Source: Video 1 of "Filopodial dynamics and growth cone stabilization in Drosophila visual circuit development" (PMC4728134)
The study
The authors culture eye-brain complexes from Drosophila pupae in a closed imaging chamber and film photoreceptor axons in the developing visual system by two-photon microscopy, over long periods and at several scales.

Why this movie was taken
It is part of the basic test of the culture method, at the scale of whole neuropils and axon layers. All photoreceptors express the membrane marker CD4-tdGFP (GMR-Gal4); the black-red-yellow colours appear to show the intensity of this one signal. No mutant or drug comparison is described. Two sessions are shown, one stack every 30 min: from P + 24% of pupal development for 19 hr, and from P + 40% for 18 hr. R1-R6 axons end in the lamina; R7 and R8 axons end in the medulla, R7 deeper. The file opens with a title card and contains many repeated frames. The last frame places two stills side by side, labelled 40% and 58% APF, with a blue bar above a green bar, probably marking R8 and R7 terminals respectively (not labelled there). Scale not given.

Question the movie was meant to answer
Do the lamina and the R7 and R8 terminals change in position, shape or spacing during culture, and if so how?

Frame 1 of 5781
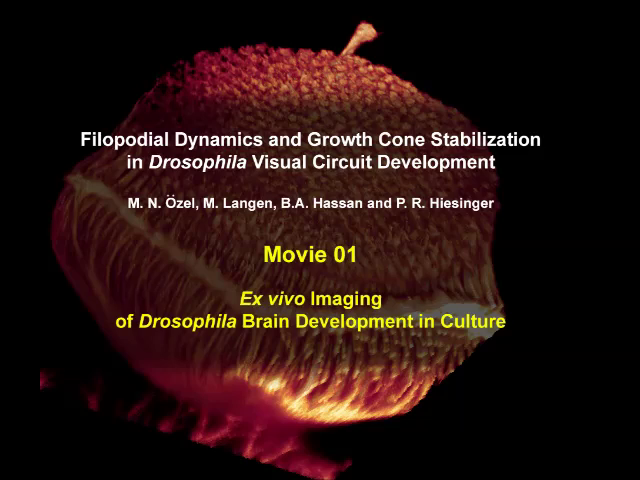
This is the fly's developing visual map, in which each eye unit (ommatidium) sends a bundle of eight photoreceptor axons into the optic lobe. R1-R6 stop in the lamina, where other work shows their growth cones fan out to partners in neighbouring cartridges, so that inputs viewing the same point in space are pooled. R8 and R7 continue into the medulla and end in each column at different depths, R7 deeper. Retinotopy depends on each terminal keeping its column, and color vision and other R7/R8 pathways depend on it reaching the right layer.

CD4-tdGFP coats photoreceptor membranes, so the movie reports the shape and arrangement of these axons but not their target neurons or glia. The experiment asks whether lamina and R7/R8 layers keep remodelling in a cultured eye-brain complex as the pupa's would.

Here, behind the title, the photoreceptor projection already forms an ordered array: small, regularly spaced labelled units tile a curved surface, and fibres run side by side toward a strongly labelled region. That repeated order fits ommatidial bundles sorted into columns. The still carries no stage label, and the dimmed view does not let me assign the units securely to lamina or medulla. It shows established order, but cannot yet show growth or change.

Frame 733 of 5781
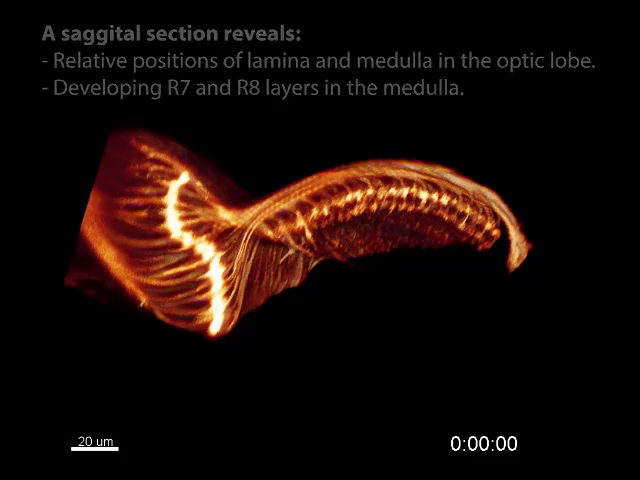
No developmental time has passed: the clock still reads zero, and the tissue has only been turned and cut open digitally. The section gives the starting anatomy at P + 24%. Axon bundles from the eye converge on the lamina, where the narrow, intensely labelled band is the lamina plexus. It is probably so bright because six R1-R6 growth cones per bundle crowd together there with little unlabelled tissue between them. R7 and R8 axons pass through, sweep over the medulla's outer face, and turn inward column by column.

They end in two closely stacked rows that the caption calls developing R7 and R8 layers: a bright outer row, probably R8 growth cones, and a dimmer, ragged inner row about 5-6 µm deeper, probably R7. The two photoreceptor types are thus already sorted by depth at this age, although little tissue separates them. The lamina and medulla meet at a sharp bend, a baseline for later movement. The large dotted surface seen earlier was probably the medulla's columnar array.

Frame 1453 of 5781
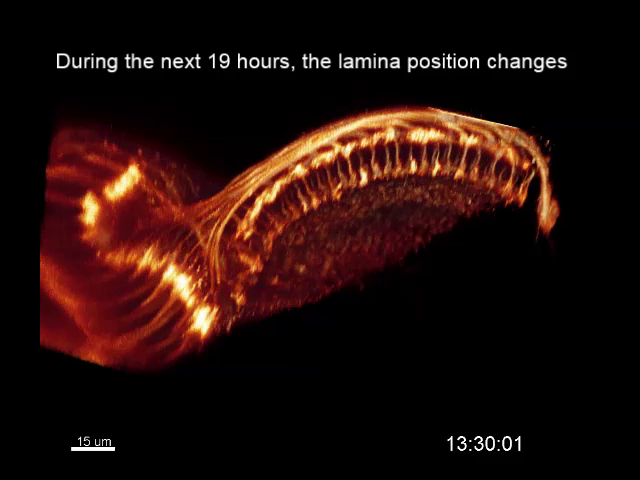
The medulla is pushing its two photoreceptor layers apart while the lamina changes shape and turns. R8 and R7 growth cones started as two adjacent rows; by 5.5 hr a dark gap opens between them, and by 13.5 hr thin axon shafts span a clear gap, linking outer R8 swellings to R7 terminals roughly 12-14 µm deeper. Each shaft stays in its column, so depth changes without obvious loss of retinotopic order. R7 tips could be extending, but other work favours passive displacement, with unlabelled lamina and medulla neuron processes growing between early-stabilised terminals. This view cannot decide.

The lamina plexus bends more deeply early on. Its end nearest the medulla's outer face holds its slope for roughly 8.5 hr, then tilts by about 30° toward the medulla's slope by 13.5 hr. Differential growth of eye and optic lobe probably drives this. Gaps in the plexus may mean that tissue is leaving the section plane or that terminals are rearranging, so they do not demonstrate axon loss.

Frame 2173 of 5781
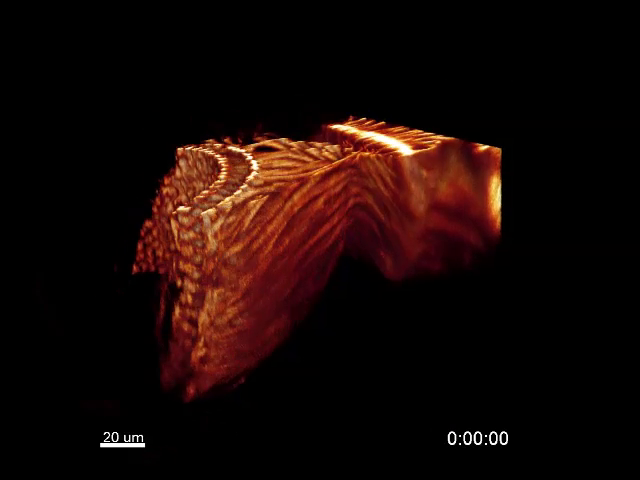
The first culture keeps its two-layered medulla to 19 hr, while the lamina turns only partway toward it: the authors' lines put the two at about 55° at the start and about 18° at the end. Between 13.5 and 19 hr, shafts still link R8 and R7 rows with little further widening, so most separation came earlier. The lamina plexus breaks up further, and between 14 and 15 hr lamina and medulla dim together as the tissue shifts. So abrupt and shared a change points to the imaging or section, not gradual bleaching or lamina degeneration; the medulla regains more signal than the lamina, so terminal rearrangement there is not excluded.

The clock then restarts with a different preparation, at P + 40%, so the jump in anatomy is not growth on film. Yet this age is close to where the first culture nominally ended, making it a useful reference. Here the lamina plexus is continuous and faces the medulla across a fan of R7/R8 axons, and two crisp terminal rows are already present. Layering therefore seems to proceed in culture better than large-scale rotation, perhaps because rotation needs forces from the intact head.

The present view only turns this tissue, showing axon bundles sweeping in ordered sheets from lamina to medulla columns.

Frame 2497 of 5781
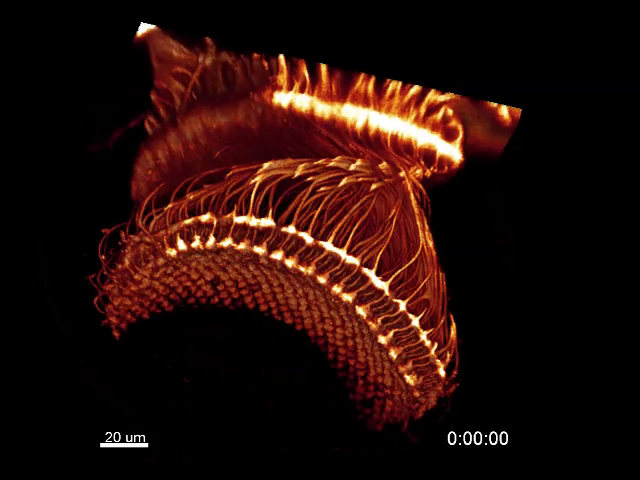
No development has occurred in this interval: the clock stays at zero while the P + 40% tissue is turned and re-cut. The section does strengthen the reference anatomy, because the lamina plexus and medulla terminal rows run parallel in the labelled sagittal plane. Comparing this with the first culture's incomplete rotation is fair only in matching planes.

The present cut shows how R7 and R8 axons preserve the map across a changing geometry. They leave the lamina, crowd together near its edge, then fan across the curved medulla so that individual bundles enter regularly spaced columns. Shafts join R8 swellings to R7 terminals that appear 10 µm deeper on one flank and 14 µm on the other. These are minimum depths, because the view is tilted enough to show R7 endings tiling the inner surface like a mosaic. Unlabelled medulla neuron processes and glia probably fill the space between rows. Any later change in this spacing, in a matching view, will test whether terminals keep separating after both layers exist.

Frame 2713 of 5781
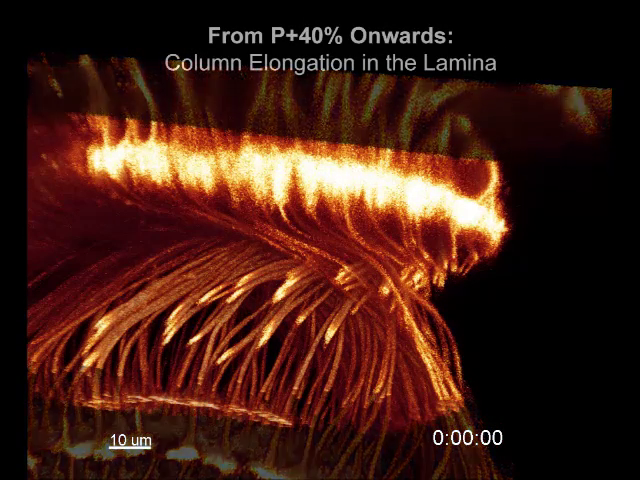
The photoreceptors have not developed further: the clock still reads zero, and the view has only moved in on the lamina. What this adds is a starting measurement for R1-R6. At P + 40% their terminals form a plexus only about 8-12 µm deep along the axon axis, probably an overestimate because the signal is saturated. In other work, R1-R6 growth cones have reached their neighbouring target cartridges by about this age, and would next lengthen along lamina neuron processes into deep columns where synapses form. The title announces that elongation, but it has not happened on film yet.

Separate axon bundles enter the plexus from the eye, and thin R7/R8 axons leave its medulla-facing side, gathering into the first optic chiasm. The darker gaps between these axons probably hold unlabelled glia and lamina neuron processes. Elongation should deepen the plexus between bundle entry and exit, whereas simple tilting would change its angle without consistently lengthening the columns.

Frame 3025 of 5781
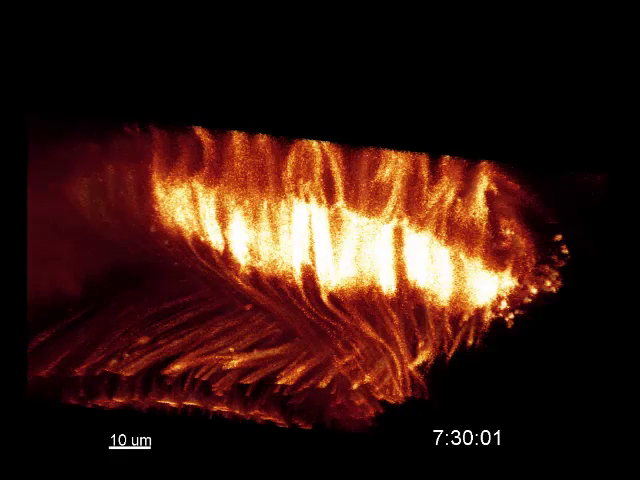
R1-R6 terminals in the lamina are now elongating: the plexus deepens from roughly 10 µm to 15-20 µm over 7.5 hr. It gains depth between the entering eye bundles and the exiting R7/R8 axons, which tilting alone would not explain. Some thickening shows by 2 hr and most of it by 5.5 hr in the central lamina, while the lateral edge stays thin until later, so columns do not all lengthen together. Saturation and section drift limit these numbers.

The plexus also resolves into upright blocks with dark slits, probably groups of cartridges aligned along unlabelled lamina neuron processes, with glia between them. R1-R6 probably extend along those processes, which would enlarge the membrane available for synapses.

The lamina's inner face approaches the medulla, and the chiasm axons look more compressed and oblique, though the shifting section may contribute. A few bright specks appear at the lamina's edge by about 4.5 hr and become a cluster of fragments by 7.5 hr, around the outermost bundles. They could be degenerating marginal axons, as edge ommatidia normally die, or culture damage.

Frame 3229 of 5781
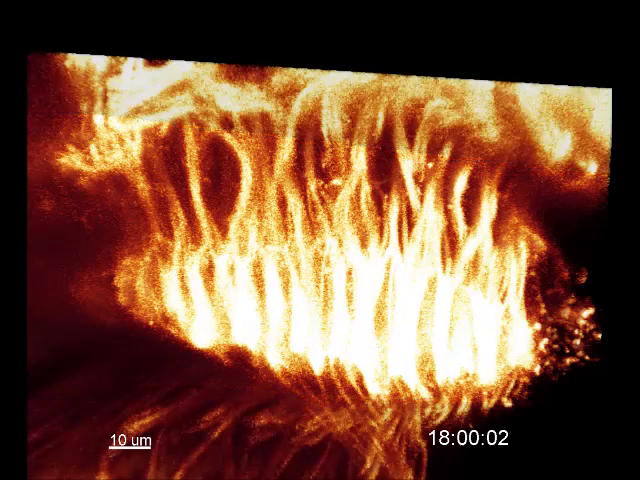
R1-R6 terminals keep lengthening until the end of this culture, turning the plexus into tall, nearly parallel columns. Its central depth rises from about 15-17 µm at 7.5 hr to about 24 µm at 11.5 hr and 30-33 µm by 17-18 hr, three to four times the starting value. The gain is quick at first, including about 5 µm between 7.5 and 9 hr, and slows after 15 hr. The displayed signal nearly doubles meanwhile, so the saturated edge probably overstates the growth; the wider separation of entering bundles from exiting axons does not depend on it. Edge columns stay shorter. The plexus's inner face moves toward the medulla, squeezing the chiasm axons until the final view opens to include more tissue.

Bundles split and arch at the plexus's eye-facing side before entering columns. These are possibly the lateral routes R1-R6 took earlier to neighbouring cartridges, or bundles parting around cell bodies. Synapse formation is not visible.

Dark pockets widen between incoming bundles, probably holding lamina neuron bodies and glia. The fragments remain confined to one edge while nearby columns stay intact, so any degeneration or damage appears local.

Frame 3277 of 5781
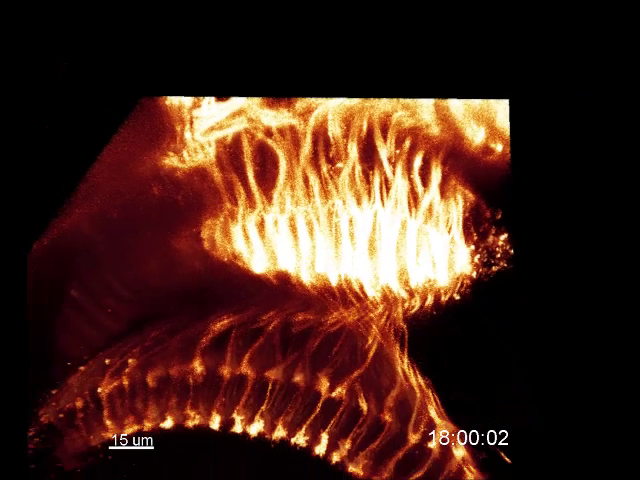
No further development occurs here, because the clock holds at 18 hr while the view widens from the lamina to the medulla. It does show where R7 and R8 have ended up, nominally near P + 58%. Their terminals still form two rows, joined by one or sometimes two visible strands per column and now about 16-20 µm apart, against 10-14 µm in the tilted view at the start. The gap has therefore probably kept growing after layering was established, but part of the difference must come from viewing angle, and the two measurements may not come from the same columns. Unlabelled medulla neuron processes growing between the rows would explain this without R7 tips navigating deeper, but an endpoint cannot separate the two.

R7/R8 axons remain continuous through the chiasm, gathering beneath the lamina and fanning into regularly spaced columns. The lengthened lamina therefore seems to have deformed the tract without breaking it. Compact R7 and R8 swellings across most of the medulla support the view that the fragments at the lamina's edge reflect a local loss, not general decline of the culture.

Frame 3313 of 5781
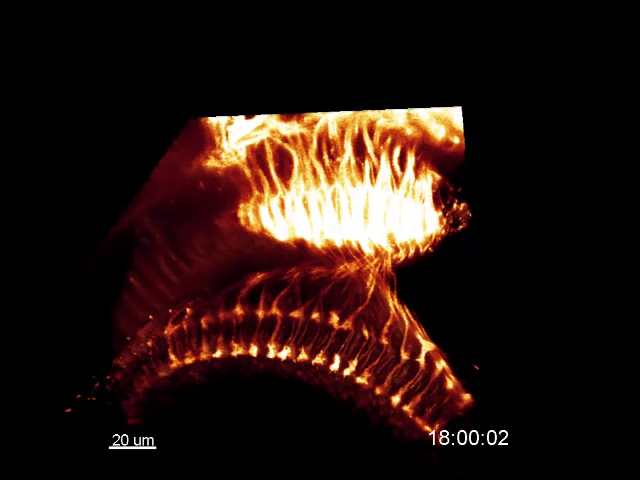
The photoreceptors are not changing here: the clock stays at 18 hr while the view widens to take in nearly the whole medulla array. Both layers prove to be complete across the arc. R8 and R7 rows lie about 15 µm apart on one flank, 17 µm in the centre and 19-20 µm on the other flank, perhaps because the array is seen at a slight tilt, and R7 endings repeat every 7 µm or so. Layering and column spacing are therefore tissue-wide, as expected if the whole neuropil grows between the terminals.

The array is roughly twice as wide as the lamina plexus, so R7/R8 axons must fan out, and their strands visibly cross beneath the lamina. In other work this first chiasm reverses the map's anterior-posterior order. Dim fragments at the medulla margin opposite the fragmented lamina edge might therefore belong to the same ommatidia, though culture damage or weak signal is possible.

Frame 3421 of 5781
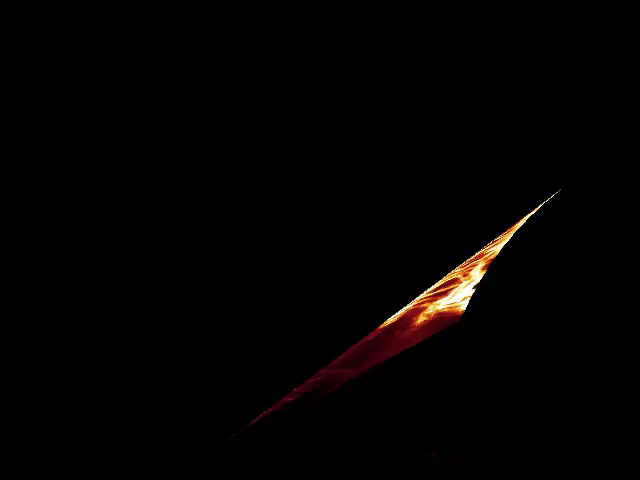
The photoreceptors show no further development. The lamina columns, crossing R7/R8 axons and two medulla rows stay unchanged at 18 hr until the display switches to a thin, oblique wedge at the edge of an imaged volume. The disappearance of both neuropils is therefore a change of section, not axon loss or collapse.

The wedge catches closely packed, roughly parallel labelled strands beside tissue with very little signal. These are probably photoreceptor bundles on the eye side of the lamina, bordered by tissue that photoreceptor axons do not enter, but too little anatomy is included to be sure. The clock is missing too, so I cannot tell which age this slice shows, and it adds no evidence about terminal spacing or lamina depth.

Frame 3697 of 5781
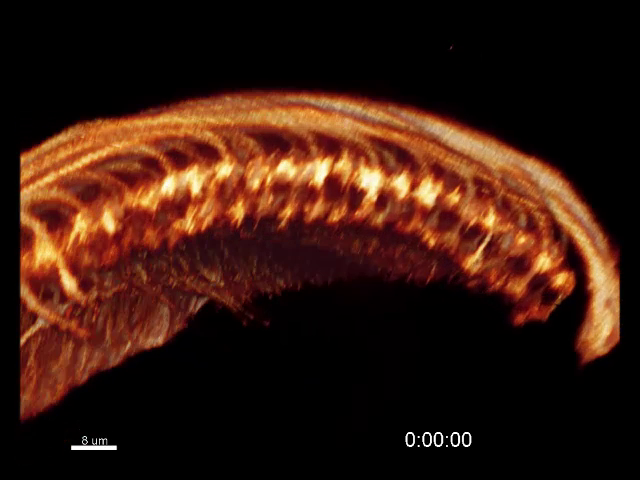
R7 and R8 growth cones already occupy separate depths at the start of the first culture, so layering here begins from an existing gap instead of dividing one layer into two. The clock is back at zero for P + 24% and nothing develops, but the closer, labelled view confirms the two rows.

R8 swellings form the brighter outer row, and R7 swellings lie just beneath, about 5-6 µm deeper from centre to centre. The R7/R8 axons run over the medulla's outer face, then bend inward one after another, keeping columns about 5 µm apart. In other work, R8 arrives first and R7 passes it, and N-cadherin acts to stabilise R7 at its depth, not to guide it there (reviewed in PMC5683756). This small initial offset is therefore probably set by targeting, leaving later tissue growth between terminals to amplify it. Their ragged outlines may include filopodia, but this still cannot show whether they are exploring.

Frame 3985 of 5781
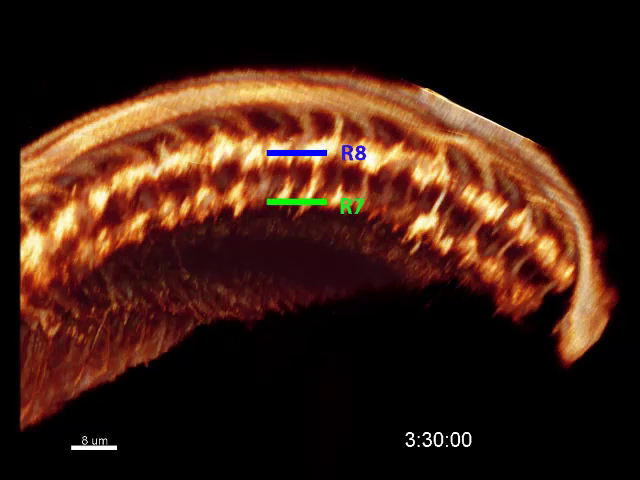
R7 and R8 terminals are starting to move apart, and the medulla between them is becoming a distinct layer. The authors' labelled bars, which run from the R8 row to the R7 tips, stand about 7.3 µm apart at the start. The gap barely changes in the first half hour, then reaches about 8 µm by 2 hr and 8.4 µm by 3.5 hr, roughly 0.3 µm per hour.

That slow pace fits medulla and lamina neuron processes growing between anchored terminals better than R7 tips each navigating deeper, though slow R7 extension remains possible. R8 keeps nearly the same distance from the outer surface of the overlying axon tract, about 14-15 µm, so the added depth lies mainly between R8 and R7.

R7 swellings also sharpen from a ragged fringe into a compact, brighter row, and thin shafts cross a clearer unlabelled gap. The terminals may be consolidating, but the tissue is drifting toward the edge of the imaged volume, so a changing section could contribute.

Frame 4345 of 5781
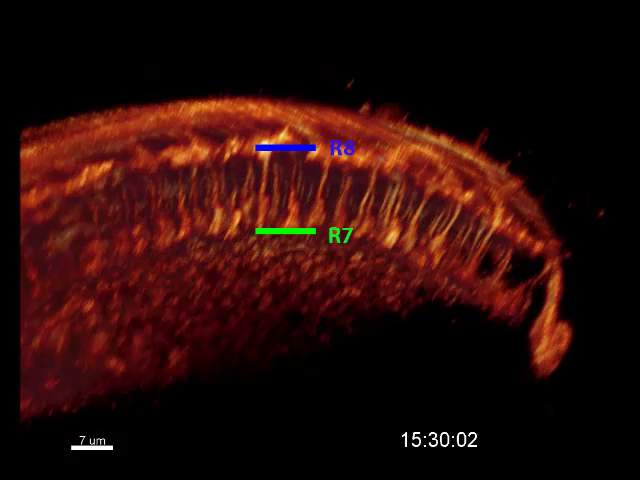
R7 and R8 terminals have moved well apart as the medulla expands between them. The labelled gap grows from 8.4 µm to about 12 µm by 9.5 hr and 13.8 µm by 13.5 hr, then barely changes by 15.5 hr.

Most of this displacement is R8 approaching the overlying tract: it goes from about 14.5 µm to 8 µm below the tract's outer surface, while R7 sinks only slightly, from 23 to nearly 25 µm by 9.5 hr, and is back near 22 µm by 15.5 hr. That argues against R7 tips steadily navigating inward. Growing medulla and lamina neuron processes probably push the terminals apart while the tract thins or flattens, though the tract surface is an imperfect landmark and the tissue shifts abruptly after 14 hr. In another movie of this study, with single R7 cells labelled, the authors report no active growth cone extension between P + 30% and P + 50% while a varicosity forms on the shaft, which agrees.

R7 terminals taper into lengthening, ordered shafts, so each axon probably adds membrane along its length. Tract and terminals dim together with the shift at 14-15 hr, which suggests an imaging or section change, not selective degeneration or gradual bleaching.

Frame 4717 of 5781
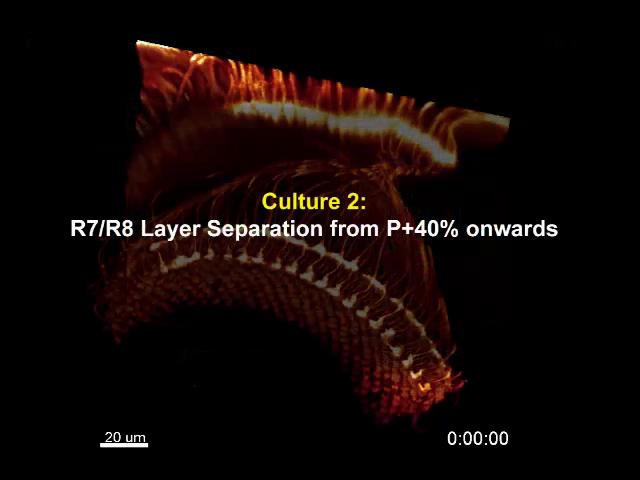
The first culture's medulla is finishing its expansion: R7 and R8 terminals ease from about 13.9 to 14.5 µm apart between 15.5 and 19 hr, after separating fastest between roughly 3.5 and 9.5 hr. Start and end stills match the authors' "2-fold" distal medulla expansion (about 7.3 to 14.5 µm). At the end R8 lies about 5 µm nearer the overlying tract's surface than at the start and R7 only about 2 µm deeper, which fits growth of unlabelled medulla and lamina processes between anchored terminals, although R7 extension is not excluded. Long, parallel shafts still join the rows, so columns survive the stretching.

Signal partly recovers by 19 hr, so the earlier dimming was not simply bleaching.

The authors label the endpoint 50% APF, although 19 hr at about 1% per hour predicts 43%, so its match to the P + 40% preparation is uncertain by several percent. That second preparation, a different animal, now reappears at time zero. Its rows look about 10-14 µm apart in this tilted view, which shortens the gap; the smaller figure is not regression.

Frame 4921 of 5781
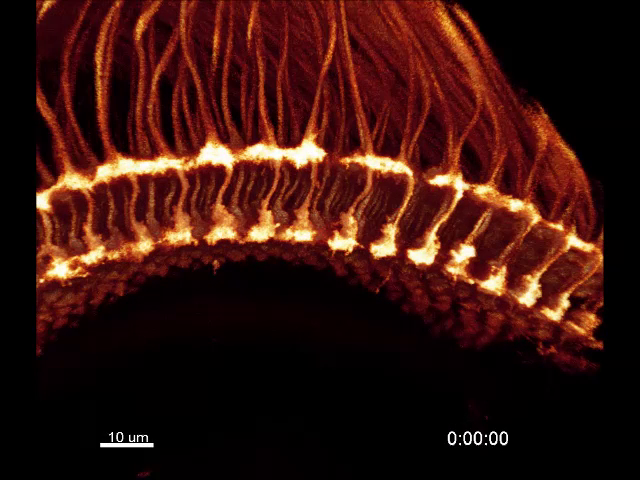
The photoreceptors do not develop here: the clock stays at zero for P + 40% as the view closes in on the medulla. What it adds is a better baseline. Seen squarely, R8 and R7 rows are about 15 µm apart along most of the arc; the smaller gap in the wider view came from tilt. This is close to the first culture's 14.5 µm endpoint, supporting comparable layer growth in culture, though they are different animals.

The two terminal types differ in form. R7 endings are separate clubs about 7.5 µm apart, each tapering into the shaft that passes the R8 row, whereas R8 swellings spread sideways into an almost continuous band. Overlap and saturation may exaggerate this, but in other work R8 growth cones do spread along the medulla border at 42-44 hr (PMC3398394). Fainter shafts beside them probably belong to columns behind.

In that work, R8 pauses at the medulla surface and then sends one thin filopodium along the R7 shaft toward layer M3 at 48-50 hr. New processes growing inward from this band would show that step; growth of tissue between the rows would instead lengthen the shafts.

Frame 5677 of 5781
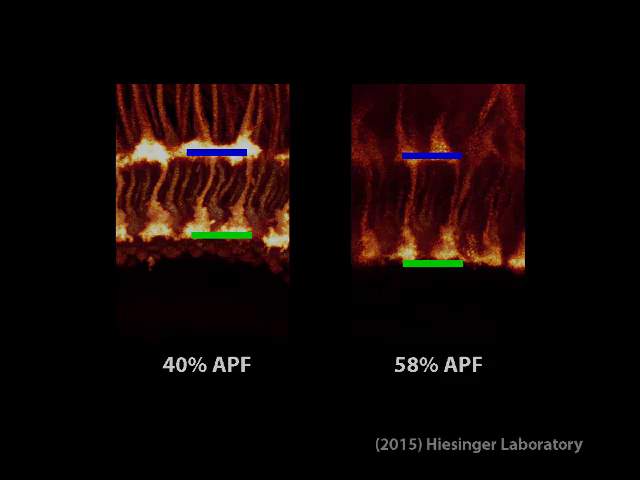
The distal medulla keeps thickening after its layers exist, but less than before. R8 and the R7 tips move from about 15.4 µm apart to 17 µm by 6 hr and 20.4 µm by 12.5 hr, then stay at 20-21 µm to 18 hr. That is roughly 1.3-fold, against about 2-fold in the younger culture. R7 columns remain about 7.5-8 µm apart, so tissue grows mainly in depth, stretching the shafts. This probably reflects processes of unlabelled medulla and lamina neurons filling in between terminals; the six adult layers named in the caption are not visible with this marker.

R8's nearly continuous band loses about half its displayed signal by 5-6 hr while R7 stays bright, and resolves into separate swellings by 12.5 hr. R8 growth cones are probably withdrawing their sideways spread: in other work they send one thin filopodium inward at 48-50 hr and shrink at the medulla border by 52-55 hr (PMC3398394). Section shift could contribute. No clear R8 processes grow toward M3 here, but they could hide along R7 shafts, since every R7 is labelled too. The late dimming affects both layers, R8 most, while columns persist, so it does not establish degeneration.

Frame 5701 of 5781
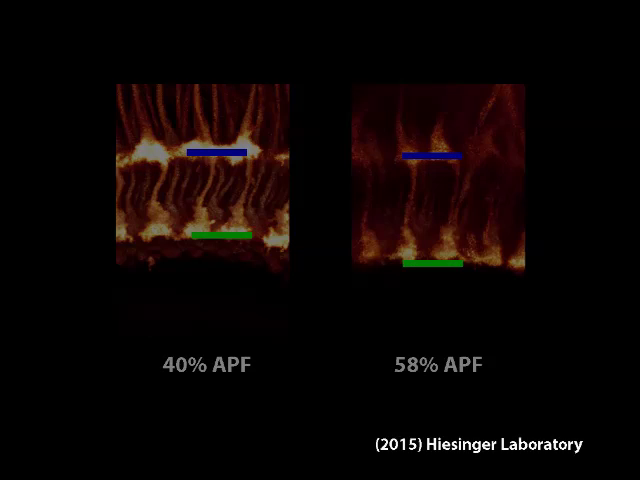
The R7 and R8 axons do not develop further here; the 40% and 58% APF stills only fade out, labels included, so the dimming is not loss of CD4-tdGFP. They summarize the older culture: the gap between the R8 and R7 rows is about 1.3-fold greater at 58%, while R7 terminals keep much the same sideways spacing, so the distal medulla grows mainly in depth and its columns persist.

The shafts between the rows curve gently at 40% and look straighter at 58%. That fits axons being drawn out as unlabelled neuron processes grow between anchored terminals, although a tilted section could also straighten them. R8 is much weaker than R7 at 58%, with only one clear swelling in the few columns shown; reduced R8 contacts, signal loss or section shift remain possible.

Taken together, layers deepen in both cultures and lamina columns lengthen in the older one without visible column mixing, while lamina rotation stays incomplete in the younger.

